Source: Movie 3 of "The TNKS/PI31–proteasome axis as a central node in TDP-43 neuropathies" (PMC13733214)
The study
The authors ask whether disease-associated forms of the protein TDP-43, and the enzyme tankyrase (TNKS), affect the activity and axonal transport of proteasomes in neurons. They use cell lines, mice carrying a human TDP-43-A315T transgene, and cultured mouse neurons.

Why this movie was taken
It is one of four movies of the control condition, for comparison with transgenic neurons and with neurons given the TNKS inhibitor XAV939. It shows live primary spinal cord cultures from non-transgenic wild-type E12.5 mouse embryos, treated with DMSO (vehicle) and imaged at 6 days in vitro. About 60% of cells in such cultures were ChAT-positive motor neurons; the cells in this field are not individually identified. Red is MV151, a fluorescent activity-based probe that binds the catalytic subunits of active endogenous 20S proteasomes. Single panel, spinning-disc confocal; the imaged field appears as a tilted area on black. Stated interval 0.5 s per frame; the printed clock runs 0:00 to 3:00 (read as min:s). Scale bar 15 µm.

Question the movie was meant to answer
Do MV151-labelled proteasomes move along the axon in control neurons, and if so in which directions and how far?

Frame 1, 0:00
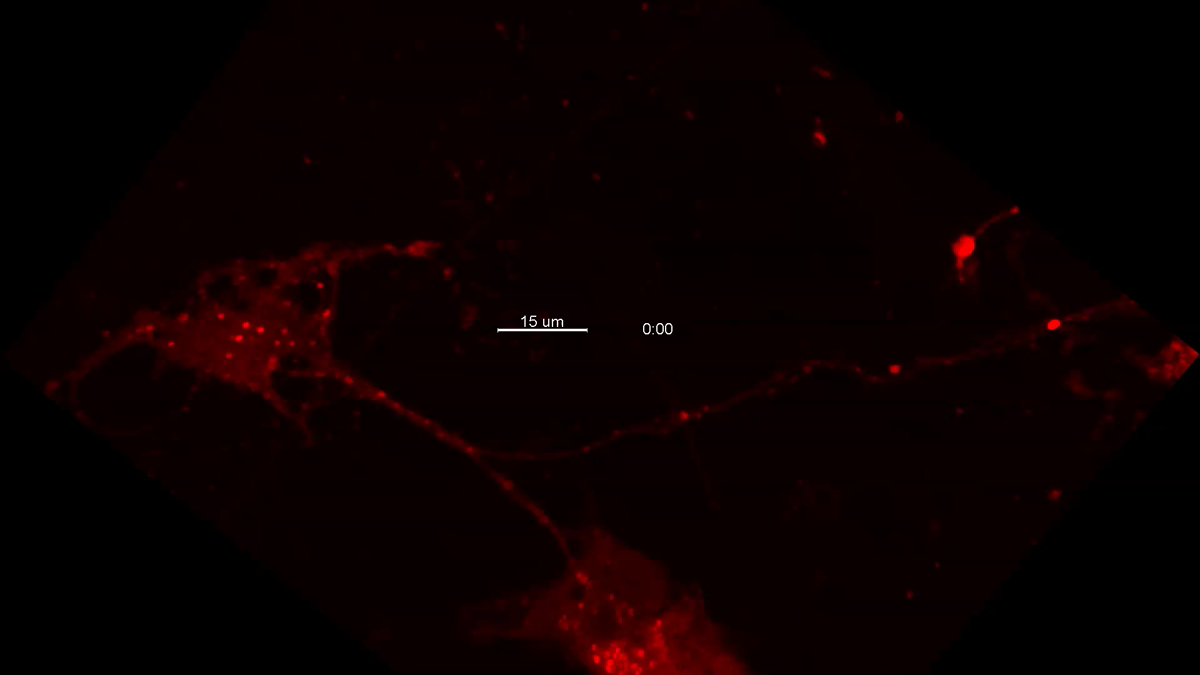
A spinal cord neuron makes most of its proteasomes in the cell body, yet it must also degrade proteins in distant neurites. The 20S core carries the proteolytic sites, and MV151 binds them covalently, so the signal reports catalytically competent proteasomes, though a punctum could be a cluster or a labelled organelle rather than one particle. Other work suggests that proteasomes travel partly by diffusion or slow transport and partly with motor-driven cargo on microtubules: kinesin outward, dynein back.

Here the cell body, about 20 µm across, holds a diffuse pool of MV151 signal plus discrete bright puncta, as expected if many proteasomes are free in the cytoplasm and some are concentrated locally. It extends several short processes and one thicker neurite studded with puncta. About 30 µm out, this neurite meets a fork or crossing: one arm reaches a second, heavily labelled cell, and a thinner one runs on for over 100 µm with widely spaced puncta. That long process is probably an axon, but its parent cell is uncertain, which matters for calling movement anterograde or retrograde.

Active proteasomes thus already populate the neurites in this vehicle-treated control. Whether these puncta are travelling or parked, one frame cannot tell; the following three minutes test that.

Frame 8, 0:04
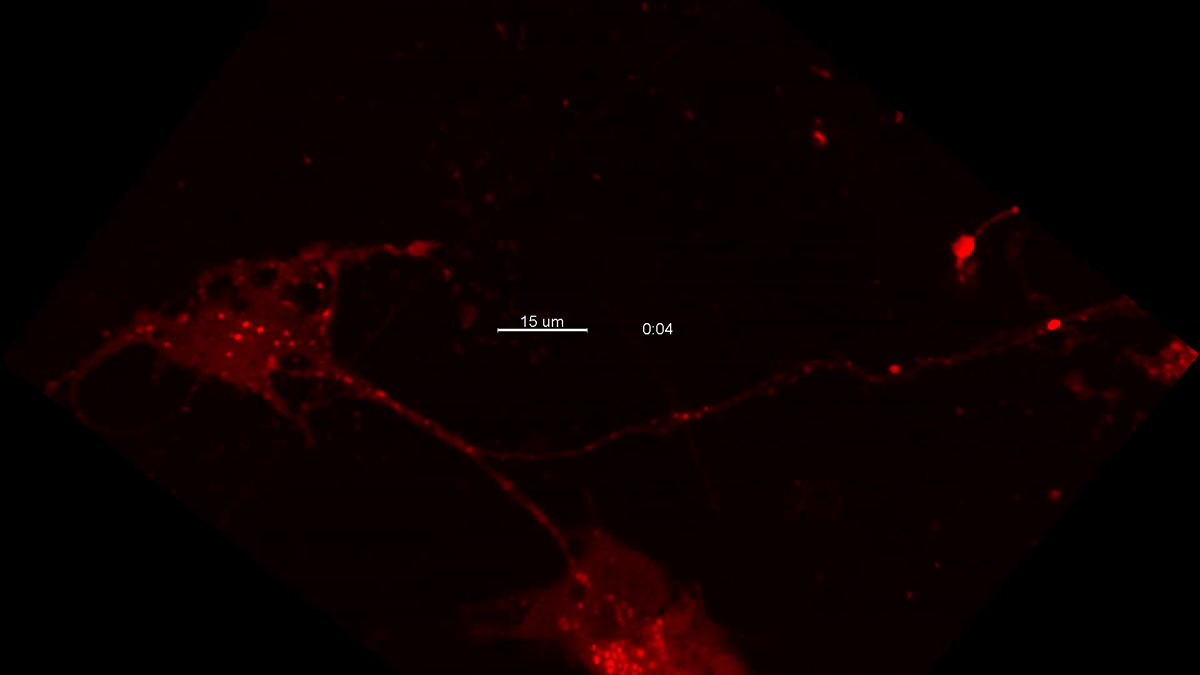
A few active proteasome puncta are already travelling toward the fork, while most of the pool stays put. The clearest separates from the fork side of the farther of the two bright distal puncta and stands about 2 µm from its centre by 0:04. Midway along the long process, a smaller punctum begins to split off the fork side of the dominant one, which therefore looks stretched. A faint punctum about 5 µm nearer the fork also shifts fork-ward by roughly 1 µm.

The outer members of the midway group, 2–4 µm beyond the dominant punctum, were already present at 0:00 and hold their places, so no outward departure is needed to explain the row. The two bright distal puncta and the main ones in the cell body and thick neurite do not move measurably.

Several puncta starting in one direction within seconds, while their neighbours stay still, rules out drift of the whole field. It suggests motor-driven cargo leaving a retained pool, although a 1 µm shift alone could still be confined diffusion.

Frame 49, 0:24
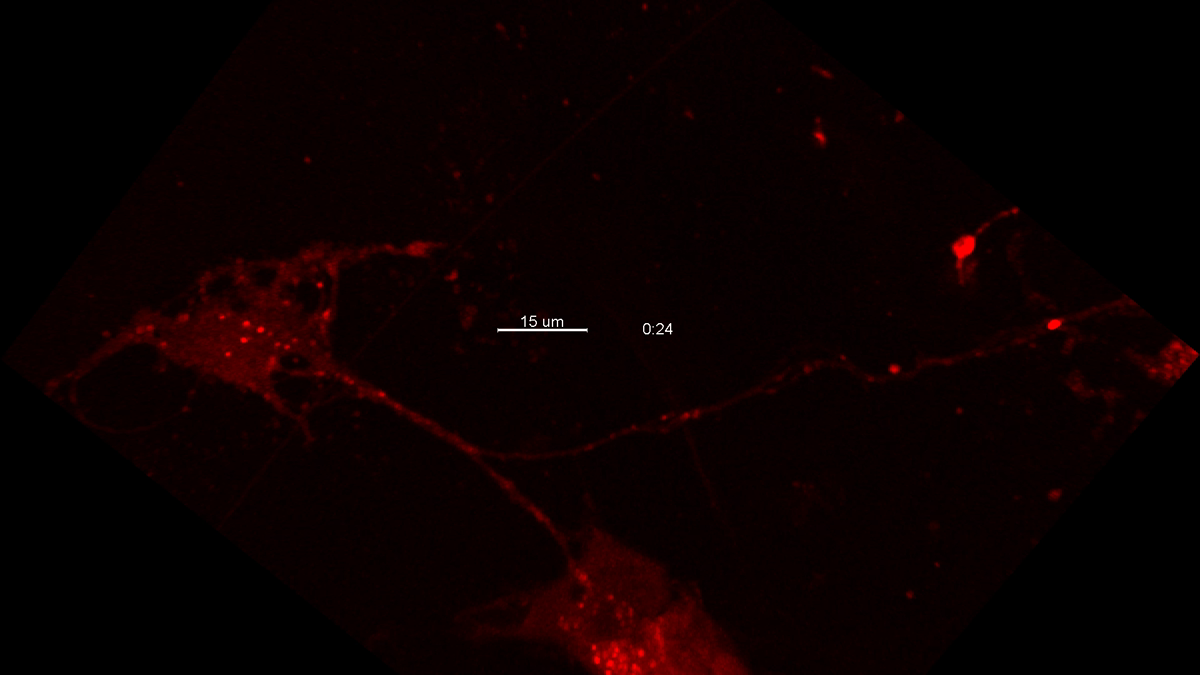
Active proteasomes make directed runs along the long process during these 20 seconds, alongside many that stay parked. The punctum that left the outer bright distal one runs fork-ward for about 11 µm, nearly without stopping until 0:20, at about 0.6 µm/s and peaking near 0.9. Distance covered so steadily in one direction is hard to get by diffusion of a visible cluster and fits microtubule motors. A fainter punctum on the fork side of the midway cluster moves the same way by 6–7 µm, then pauses at about 0:22.

Traffic is bidirectional: another punctum first drifts fork-ward, then reverses at about 0:07 and moves outward by about 4 µm by 0:18. Such a reversal fits cargo that can engage opposing motors. Beyond the outer bright punctum, one more moves about 3–4 µm fork-ward and ends against it.

The two bright distal puncta and the main members of the midway cluster hold position, so transported and retained proteasomes share one process. Both visible cell bodies lie on the fork side. Fork-ward is therefore probably retrograde, unless the process comes from a cell outside the field.

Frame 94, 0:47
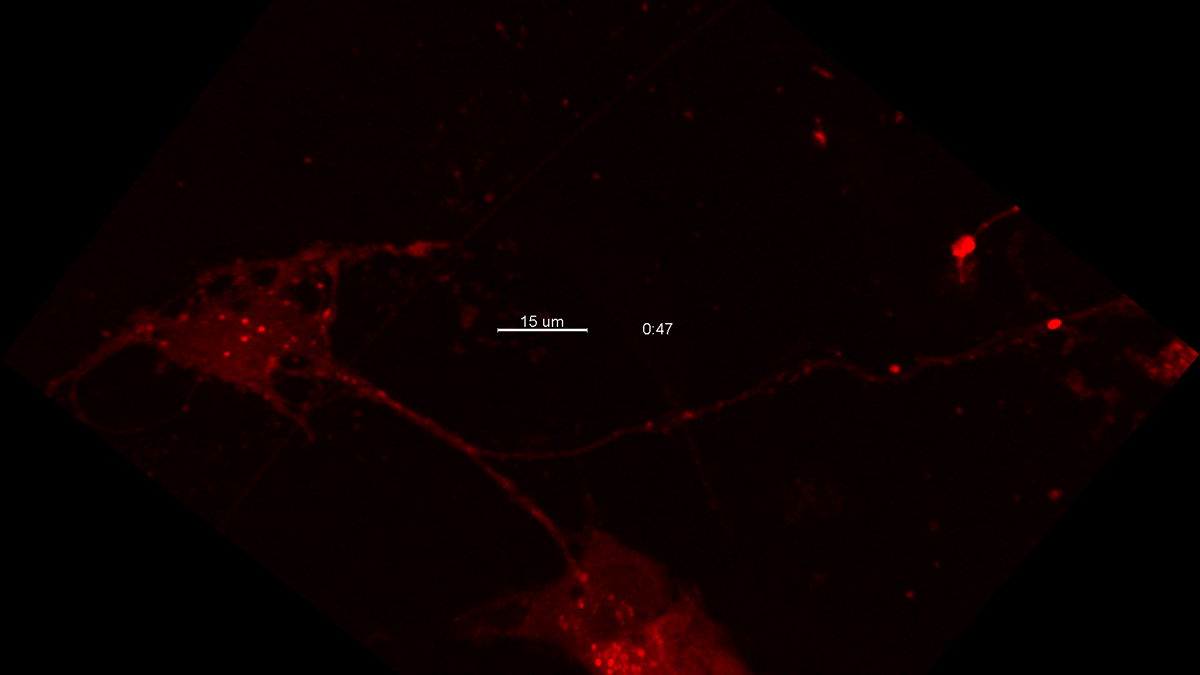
Active proteasomes travel both ways through the stretch between the fork and the midway cluster. The faint fork-ward punctum resumes after its pause and covers about 9–10 µm in 11 seconds, roughly 0.9 µm/s, before slowing about 13 µm from the fork. That speed and persistence are within the range of motor-driven cargo.

The punctum that split from the cluster's fork side waits until about 0:26, then moves several micrometres fork-ward, so retention at the cluster is reversible. At 0:47 it lies about 7 µm from the cluster, where it meets a dimmer punctum coming outward: this accounts for the elongated spot there. On the far side of the cluster, the outermost member first jumps inward at about 0:24, then moves outward by about 4 µm in steps. Another punctum, nearer the fork, also gains about 4 µm outward.

The outward movements are slower, near 0.2 µm/s on average, and broken by hesitations, as if motors engage only part of the time. The distal traveller has almost stopped, and the two bright distal puncta and largest cell-body puncta have not moved.

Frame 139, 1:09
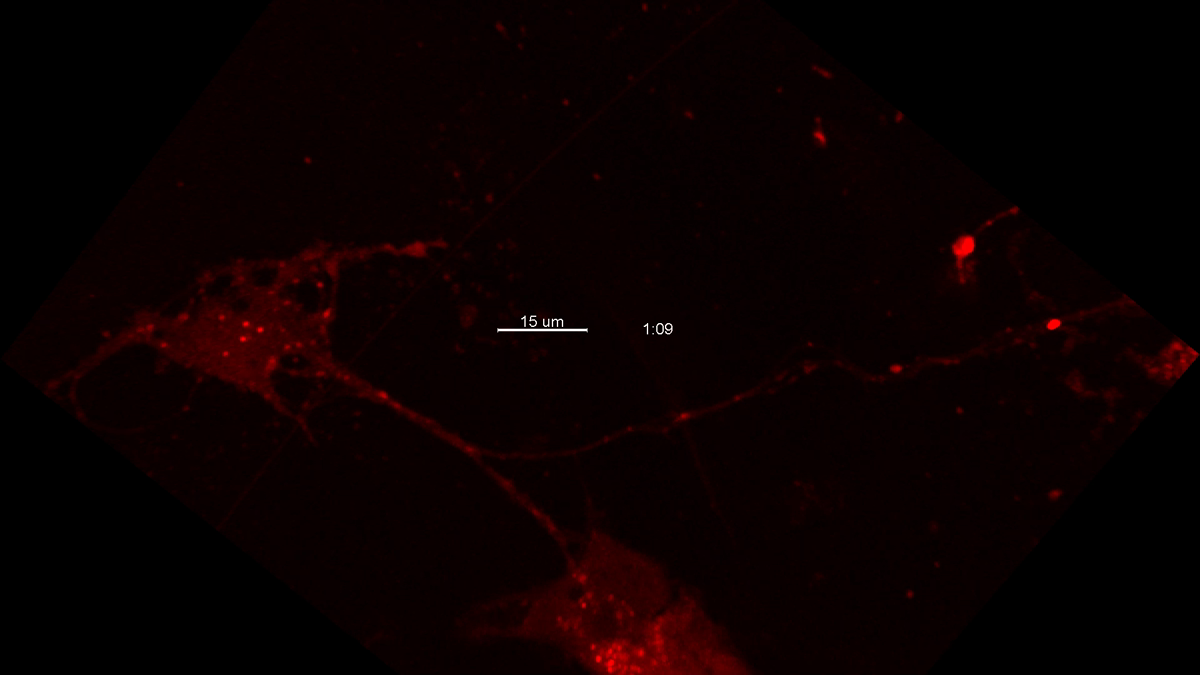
Active proteasomes continue to move in both directions, and one arrives at the midway cluster. The two puncta that met at 0:47 pass each other: the brighter one continues about 3 µm fork-ward, while the dimmer one travels outward by about 6 µm, speeding to roughly 0.6 µm/s, and reaches the cluster at about 1:09. Its arrival explains why the cluster ends elongated on its fork side. The cluster can therefore capture passing particles as well as release them, though what holds them is not visible.

The outermost traveller beyond the cluster gains another 3 µm outward. Farther out, the punctum that had run fork-ward early on wakes from its pause and moves about 3 µm closer to the fork after 0:57. A faint punctum runs about 8 µm to within 1–2 µm of the fork by 1:07, beyond which it is lost against the brighter thick neurite.

In the thick neurite, a punctum moves about 4 µm away from the first cell body between about 0:45 and 1:06, ending beside a stationary neighbour. Outward is probably anterograde if the neurite belongs to that cell. The bright distal puncta remain parked.

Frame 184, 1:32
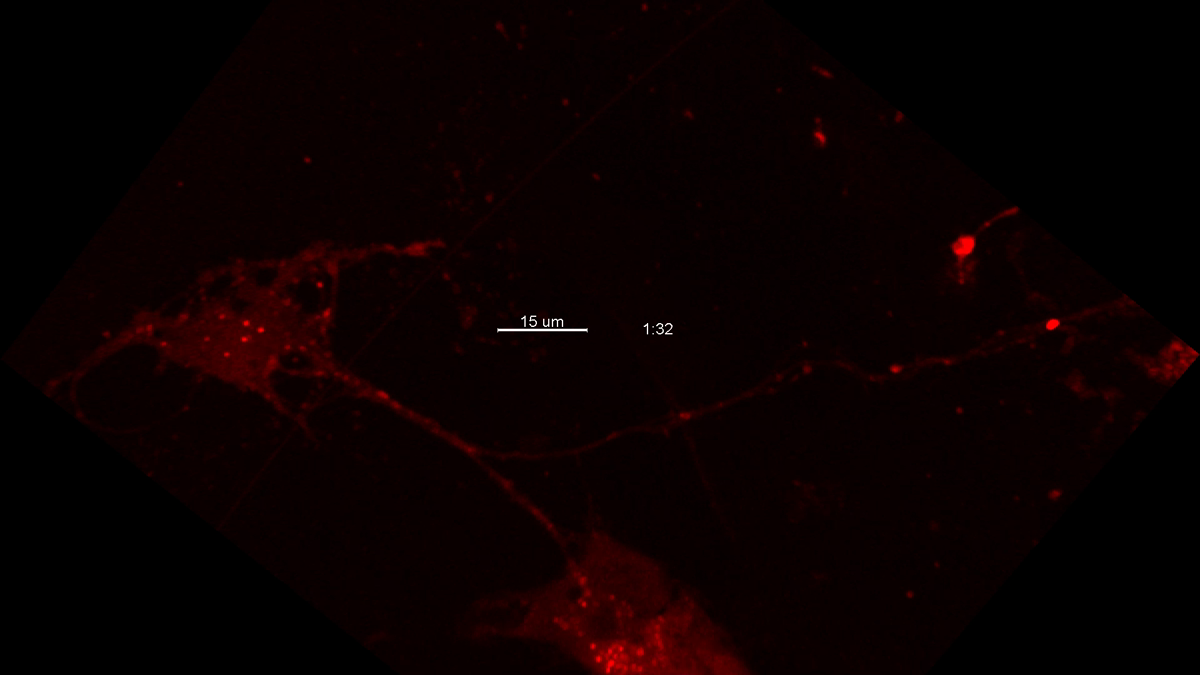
Active proteasome transport continues stepwise, with both a pause and a reversal. The fork-ward punctum that came from the midway cluster moves another 3 µm between 1:09 and about 1:20, about 0.3 µm/s on average, then halts until about 1:30. Its path can be followed without a break, so this is one particle, not a swap between two. It stops where a fainter punctum already lies, and the two overlap during the pause, which could reflect a shared holding site or simply chance.

Beyond the cluster, the outward traveller turns around at about 1:11 and loses about 3 µm toward the fork by 1:32. A switch from outward to fork-ward suggests that opposing motors can act on the same cargo, although slow constrained diffusion could contribute over so short a distance. Farther out, the early long-distance runner moves a last 1–2 µm and stops against a stationary punctum at about 1:18, some 18 µm from where it was first seen.

The midway cluster, the two bright distal puncta and the main puncta in the thick neurite hold position, so mobile and retained proteasomes still coexist.

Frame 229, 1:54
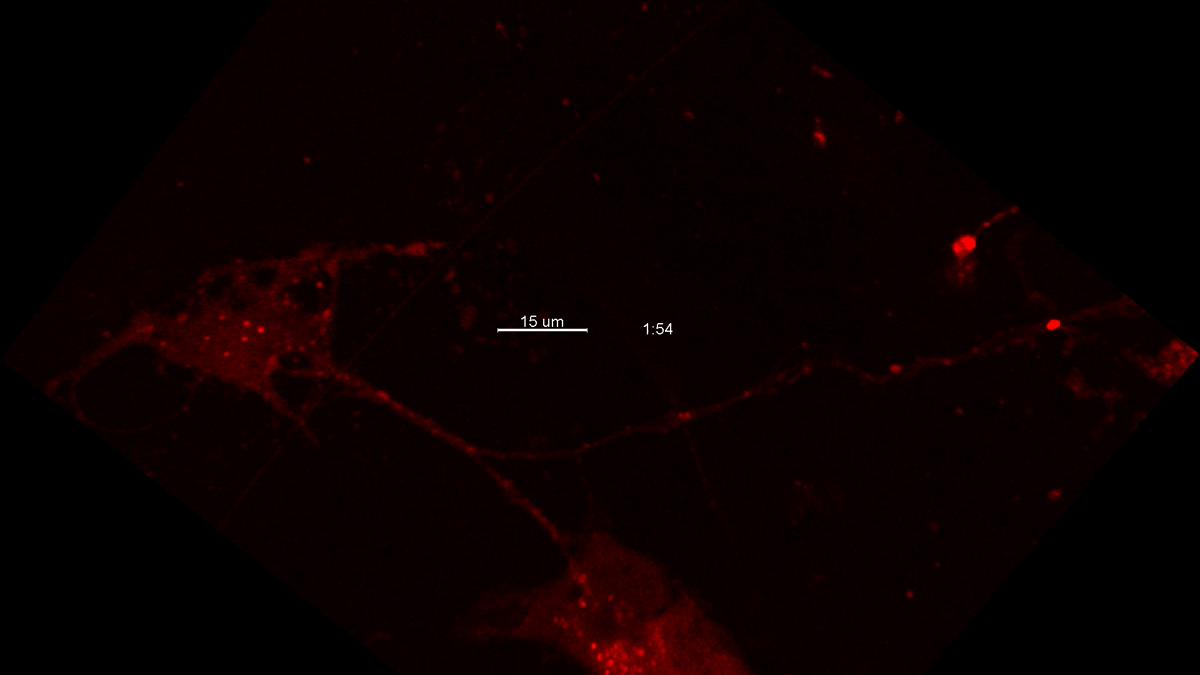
Active proteasomes leave their pauses and again travel in opposite directions. The fork-ward punctum moves off at about 1:30 and gains about 4–5 µm by 1:54, near 0.2 µm/s. The fainter punctum it had overlapped separates the other way, about 3 µm outward, so two particles have passed or parted rather than one moving as a unit.

Beyond the midway cluster, the traveller that had turned back reverses once more and moves about 4–5 µm outward, reaching roughly 11 µm beyond the cluster at 1:54. The punctum that is now distinct there therefore arrived from the cluster side, not from farther out. Repeated reversals with net outward progress fit cargo carrying opposing motors, with the outward ones prevailing over minutes.

Farther along, a punctum becomes traceable at about 1:43 and moves about 2–3 µm fork-ward.

The midway cluster resolves into two puncta about 1.5 µm apart without leaving its site, so it holds at least two labelled particles. The main cell-body puncta and bright distal puncta stay, which favours local retention for these larger structures.

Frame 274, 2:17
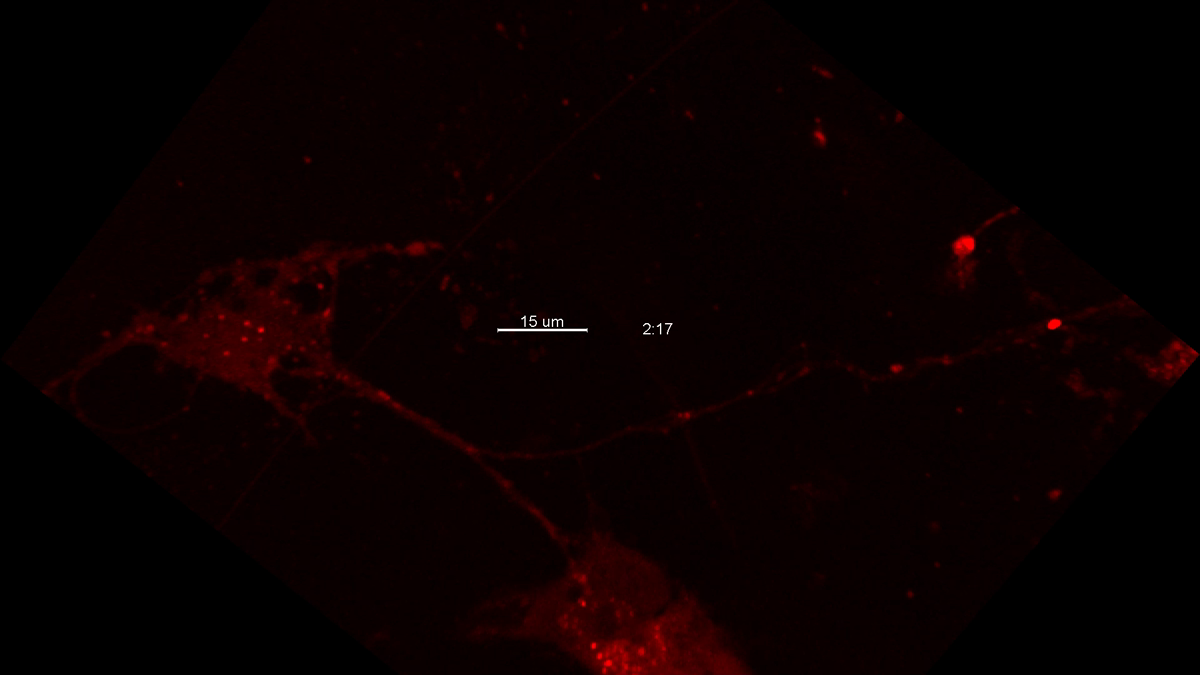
An active proteasome punctum makes a fast run toward the fork. The particle that had been advancing in steps waits until about 2:00, then covers about 6 µm in 6 seconds, near 1 µm/s, becoming fainter as it goes. A faint punctum probably continuing the same journey reaches about 9 µm from the fork by 2:17. The acceleration from step to run is what intermittent motor engagement would give, and it explains why the particle seems to vanish from its 1:54 site.

In the thick neurite, another faint punctum moves about 6 µm toward the first cell body between about 1:57 and 2:06, at about 0.7 µm/s. It passes parked neighbours, so movement occurs on both sides of the fork. Far out, a further punctum advances about 5 µm fork-ward in two steps separated by a pause.

The outward traveller beyond the midway cluster ends its journey at about 2:00 and then does not move, about 11–12 µm from the cluster. The cluster, the two bright distal puncta and the brightest thick-neurite punctum are also retained. Parking thus follows transport for some particles, rather than marking a separate immobile population.

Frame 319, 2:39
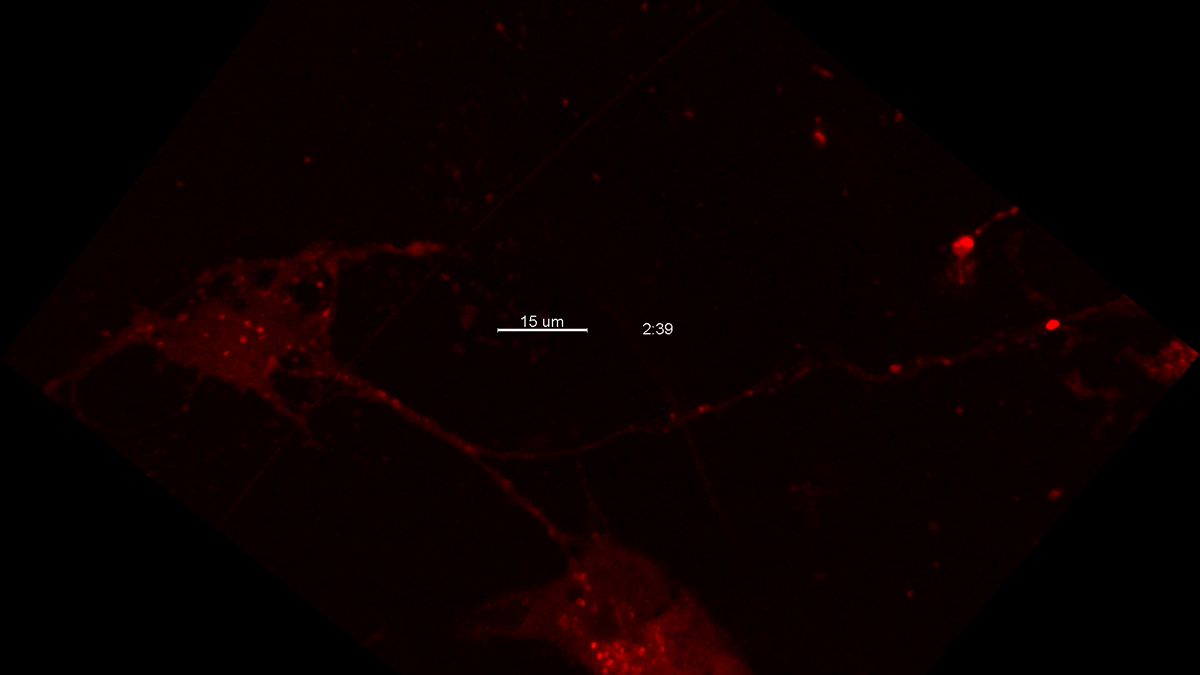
The midway cluster of active proteasomes comes apart, its two members moving in opposite directions. From about 2:23 the brighter one moves outward, away from the fork, by about 3 µm by 2:39, peaking near 0.4 µm/s and slowing as it goes. The dimmer one shifts about 1 µm fork-ward over the same seconds. Both remain visible throughout, so this is movement and not a focus swap. Near-simultaneous departure suggests that a shared tether was released, or that opposing motors pulled the pair apart.

Nearer the fork, a faint punctum continues fork-ward at about 0.4 µm/s and comes within 1–2 µm of the fork by about 2:36, where it can no longer be separated from the brighter thick neurite. Far out, another moves past a stationary punctum and gains about 4 µm fork-ward by 2:29: obstacles or docked neighbours do not block it.

In the thick neurite, a punctum beside the brightest stationary one moves about 1.5 µm away from the first cell body between 2:22 and 2:29. The bright distal puncta hold position, so release is local to particular particles.

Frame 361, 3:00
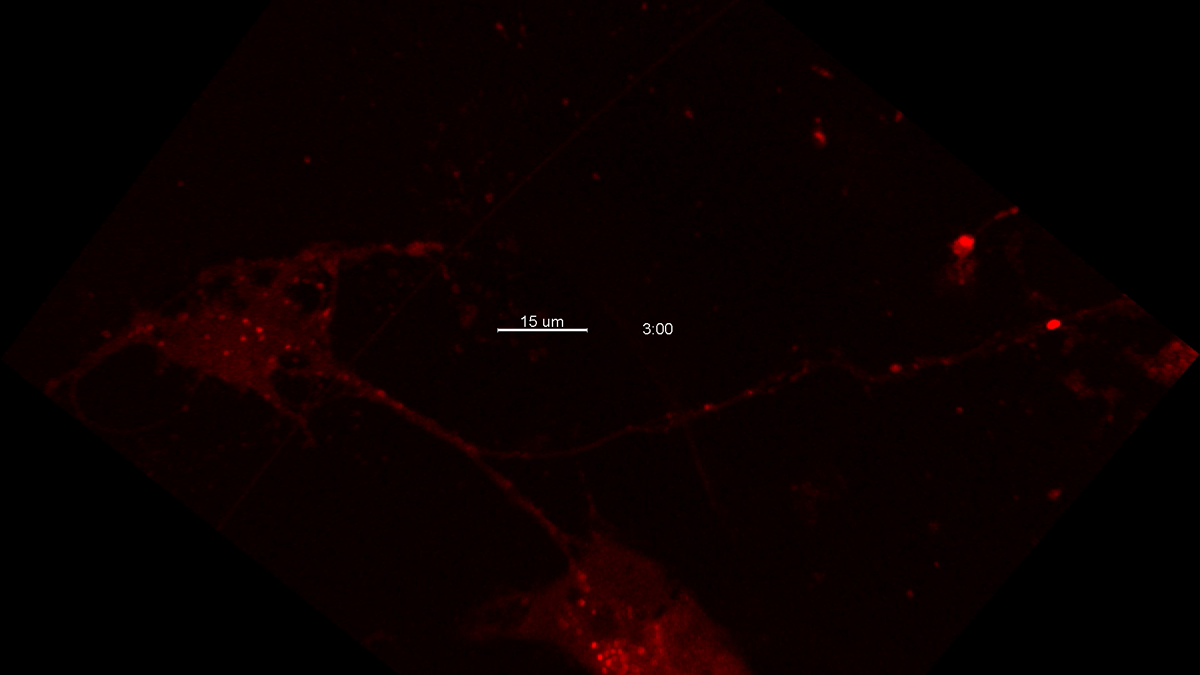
Active proteasome movement slows over the last 21 seconds, and no new long run is resolved. The brighter member of the former midway cluster adds about 1 µm outward and nearly stops, while its former partner holds about 6 µm away. The fork-ward punctum far out creeps less than 1 µm, and the outward traveller that parked at about 2:00 has not moved since. In the thick neurite, the punctum that had just stepped away from the first cell body adds about another 1 µm outward. Pauses like these have followed most runs, as expected if motors detach or if particles are caught by local anchors; the movie does not show which.

The bright distal puncta and main cell-body puncta also persist.

Over three minutes this control process therefore carries proteasome puncta both ways. Some moved about 12–18 µm fork-ward and one cluster-derived particle could be followed for at least about 24 µm, while outward travellers gained about 4–11 µm with pauses or reversals. Fork-ward is probably retrograde because both visible cell bodies lie on that side, but the parent cell is not proved. Diffusion of unclustered proteasomes remains untested.

